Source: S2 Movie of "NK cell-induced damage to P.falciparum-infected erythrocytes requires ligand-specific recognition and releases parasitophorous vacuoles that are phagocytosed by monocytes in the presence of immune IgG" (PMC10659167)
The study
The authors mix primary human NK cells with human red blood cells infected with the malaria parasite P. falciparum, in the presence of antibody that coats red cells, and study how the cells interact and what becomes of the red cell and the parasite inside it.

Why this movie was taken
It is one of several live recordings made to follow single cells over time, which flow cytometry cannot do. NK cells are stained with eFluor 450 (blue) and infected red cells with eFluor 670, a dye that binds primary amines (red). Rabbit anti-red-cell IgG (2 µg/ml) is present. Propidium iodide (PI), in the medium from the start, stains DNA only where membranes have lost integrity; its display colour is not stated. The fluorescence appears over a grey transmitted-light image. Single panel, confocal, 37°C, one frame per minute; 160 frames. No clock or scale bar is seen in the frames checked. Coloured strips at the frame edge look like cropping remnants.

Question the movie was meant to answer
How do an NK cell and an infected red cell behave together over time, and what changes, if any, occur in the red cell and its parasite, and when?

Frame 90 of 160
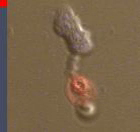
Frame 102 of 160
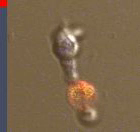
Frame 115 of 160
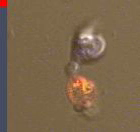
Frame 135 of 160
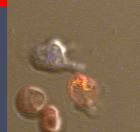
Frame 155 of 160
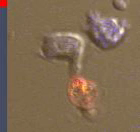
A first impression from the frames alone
The NK cell stays tethered by its tail to a dead target for about 78 min while its front keeps crawling. In every sampled frame after lysis the tail ends at or very near the same region of the ghost, while the body stretches, folds, bends nearly at a right angle (155) and points in different directions. The motor works but the rear adhesion does not dissolve. In other targets, CD16 shedding and target caspase activity help killers let go. A red cell ghost has no nucleus, keeps its IgG coat and may give no apoptotic detachment signal. Inference: killing a red cell may trap the killer and limit serial killing. Brief narrow gaps (135, 158) could be a thin tether rather than release.

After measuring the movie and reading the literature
Killer cell stays tethered to its dead target
In this one pair, an NK cell stays at its killed red cell by a thin tail for at least 78 minutes while its front keeps moving, but the tail pose began about 24 minutes before the red cell burst, and the paper already says NK cells mostly stay attached.

What this movie cannot test comes first: whether the tail holds the ghost or the glass beside it, which receptors hold it, and whether a nucleated target would have let go. It shows one NK cell and one target.

An NK cell that has killed is expected to move on. Here the infected red cell loses its dye between frames 81 and 82, yet to frame 160 the killer's thin tail ends at the ghost's upper edge while its body stretches, folds and swings round. Texture in a ring just outside the target is above background on the tail side in 72 of 79 frames, and on an equal tail-free side in 1 of 79. Nearest the edge the count drops to 46 of 79, so exact contact is less secure, and a few frames show a narrow gap (135, 138, 158). The observation stands for at least 78 minutes, cut off by the file end.

The interpretation is not supported. The tail pose appears at frame 58, 24 minutes before lysis, so death of the target cannot have started it. Its angle does not shift detectably at lysis in three ring choices. One result goes the other way: the contact arc narrowed at lysis in two of three rings, so lysis may have changed the contact, or the target's altered outline changed the measurement. Nor need a ghost prevent further killing: the one S3 cell drags a ghost and damages more infected cells.

Known behaviour covers the case. PMC3945532 describes an attachment phase in which an NK cell stays attached yet seeks to migrate away, on average 110 minutes in activated and 14 in resting cells. Around 40% of NK cells did not leave lysed antibody-coated nucleated targets in PMC6122987. The match is imperfect, since the source used resting cells and added antibody. I put this reading at about 0.75; a tail held on the glass at about 0.15.

The source states that NK cells mostly remained attached to damaged infected red cells and prints this cell, tail at the target, at 57, 80, 98 and 158 minutes. Its Fig 5 movies cannot be followed cell by cell, and its electron micrographs show contact with ghosts without timing. A stationary tail was seen in none of the four other movies. What is left is a timing detail in one pair, already visible in Fig 3B. The idea that ghosts hold killers longer remains untested, and I score the finding low.

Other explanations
(1) Trap: an anucleate ghost gives no detachment signal, so the killer is stuck. About 0.08 as a contributing cause. For: long dwell, 1 of 1. Against: tether precedes lysis by 24 min; 1 of 1 S3 cell drags a ghost and damages further iRBC, although it too kept ghosts attached; nucleated opsonised targets also hold about 40% of killers. Untested: no nucleated control. (2) Tail held on the glass beside the target. About 0.15, not excluded: target centre moves only about 3 px, debris registration failed (1 usable frame), and near-edge texture is present in only 46 of 79 frames. Against: tail stays on the original contact side. (3) Brief release and recapture at gap frames (135, 138, 158). About 0.1, can coexist with the others: the tail is back at the same place in later frames, but one-minute sampling cannot exclude it. (4) Repeated or spliced frames: excluded.

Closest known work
Nearest: PMC3945532 (opened by keyword): attachment, in which the NK cell stays attached but visibly seeks to migrate away; 110 min IL-2-activated, 14 min resting; differs in nucleated targets and no opsonising antibody. PMC10659167 (source, opened): same movie and same statement. PMC6122987 (opened): CD16 shedding aids leaving rituximab-coated targets; 60 +/- 14% leave lysed ones, 20 +/- 9% with TAPI-0. PMC8008054 (opened by keyword): 53% detach from anti-CD20-coated 221 cells, 72% with afucosylated antibody. PMC6019063 (opened by keyword): NK ADCC on iRBC; no post-lysis dwell in passages returned. PMC7614748: abstract only. Left as new: only the timing detail that in this one pair the tail pose precedes ghosting, itself visible in Fig 3B.

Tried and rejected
Mask-based gap: constant 1.4 px in every frame, unusable. Debris registration to separate ghost-bound from glass-bound: median correlation 0.32, 1 usable frame. Inner ring 16-19 px: detects the tail in only 46 of 79 frames, and before lysis its control sector also overlaps the target (28 of 53 in frames 5-57), so it is weak both ways. Following cells in S4 and S5: not possible. Lysis as the start of tethering: rejected, pose begins at frame 58. My first wording, that lysis does not alter the contact: withdrawn, arc narrows in 2 of 3 rings. Search for anucleate target release: nothing closer.

